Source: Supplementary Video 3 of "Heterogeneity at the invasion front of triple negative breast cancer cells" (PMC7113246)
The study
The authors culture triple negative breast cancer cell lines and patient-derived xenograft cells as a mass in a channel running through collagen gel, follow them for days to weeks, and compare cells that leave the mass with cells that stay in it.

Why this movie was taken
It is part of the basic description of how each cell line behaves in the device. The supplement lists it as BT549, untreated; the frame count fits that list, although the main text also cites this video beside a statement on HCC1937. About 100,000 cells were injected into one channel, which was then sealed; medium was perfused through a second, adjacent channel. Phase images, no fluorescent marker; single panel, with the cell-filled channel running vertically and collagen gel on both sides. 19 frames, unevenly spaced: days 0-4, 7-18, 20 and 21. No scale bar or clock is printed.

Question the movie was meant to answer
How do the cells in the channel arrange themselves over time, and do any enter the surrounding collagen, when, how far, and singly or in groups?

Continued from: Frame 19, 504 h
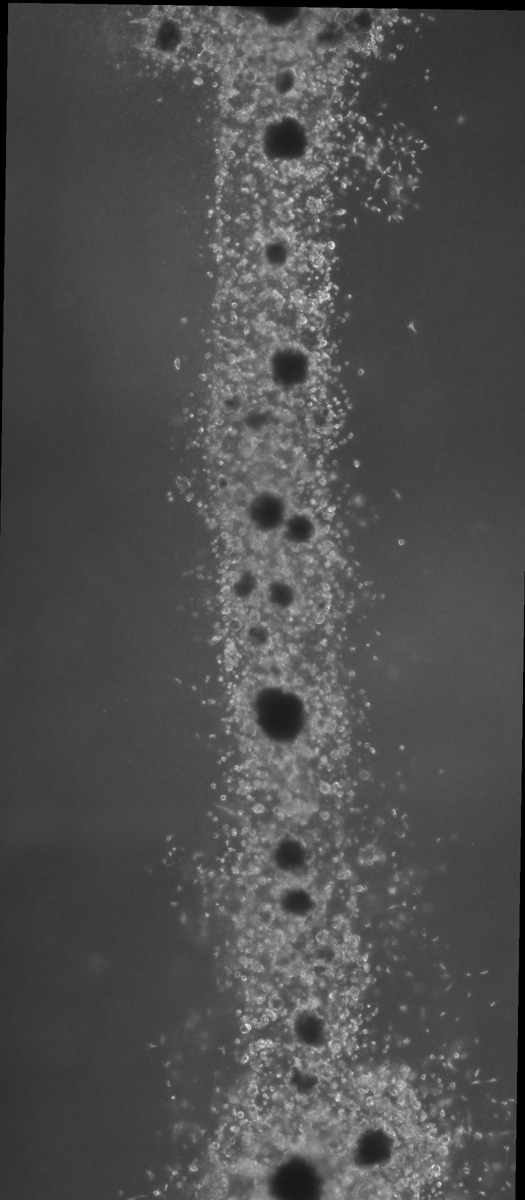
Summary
The tumour cells, listed as BT549, divide between cohesive spheroids and loose single cells, and some of the loose cells enter the collagen. From a packed suspension at 0 h they form clumps by 28 h (day 1), as the channel narrows by only 6-8%, and mostly dense, smooth spheroids by 56 h (day 2). The midline pair touching at 84 h (day 3) merges into a capsule by 140 h (day 7) and is nearly round by 224 h (day 10), with no change in outline area. This slow rounding fits adhesion and cortical tension driving cell rearrangement. Spheroids then capture neighbouring clumps, but the largest grow little.

Single cells lie beyond the wall by 56 h and probably come from the loose population, since the spheroids send out no strands. Their front stays shallow until about 280 h (day 12), then deepens locally from 308-336 h (days 13-14). One exit, already marked by a small group at 252-280 h, becomes a strong breach by 476 h (day 20). Changing cell shapes suggest reversible probing. Between about 196 and 364 h, a little-invaded stretch of channel also widens by about a sixth.

Label times assume even spacing; the days follow the listed schedule. Adhesion molecules, matrix cutting, division and death were not measured.

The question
The movie answers this clearly for arrangement, onset and broad distance, and partly for mode of invasion. The cells arrange as spheroids among persistent loose cells (112, 280 and 504 h). Cells enter the collagen by 56 h; the specks at 28 h are uncertain.

Most invaders remain within half a channel width through 280 h. By 336 h a few reach about two-thirds, by 364 h some exceed four-fifths, and by 476-504 h the deepest are about a channel width out. They are separate cells, although the files at 308-336 h and the late breach place several along one exit. No cohesive strand appears, but the sparse sampling cannot exclude brief contacts or following. One channel cannot show how typical this is, and the line's identity rests on the supplement's list.

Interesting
1. The largest spheroids hardly change size: the fused midline one keeps its outline area to within about 8% from 140 to 504 h, although cells and clumps remain around it. Growth inside may be offset by death or shedding, or division may be arrested there. The constant size is fairly certain, the cause is not. Resolved loose cells in the channel also do not become more numerous, though late haze makes counting weak. EdU, cleaved caspase-3 and a hypoxia probe in sections would test it.

2. The early touching pair fuses, the pair touching at 476 h keeps its notch at 504 h, and another close midline pair never joins, its spacing constant from 280 h. Fusion may require sustained contact and slow as spheroids mature; in cartilage-forming spheroids, older ones did integrate more slowly [PMC9461702]. The difference is clear, but the cause is uncertain and the late pair had little time. Pairing young and old spheroids, with cadherin or myosin inhibition, would test it.

3. The late breach is local and builds up over more than a week, while the opposite stretch of wall remains nearly uninvaded. A weak gel site, a track opened by leaders or an invasive subclone could explain it. Patchiness is fairly certain; mechanism is not. Collagen reflection imaging, protease inhibition and barcoded cells would separate these.

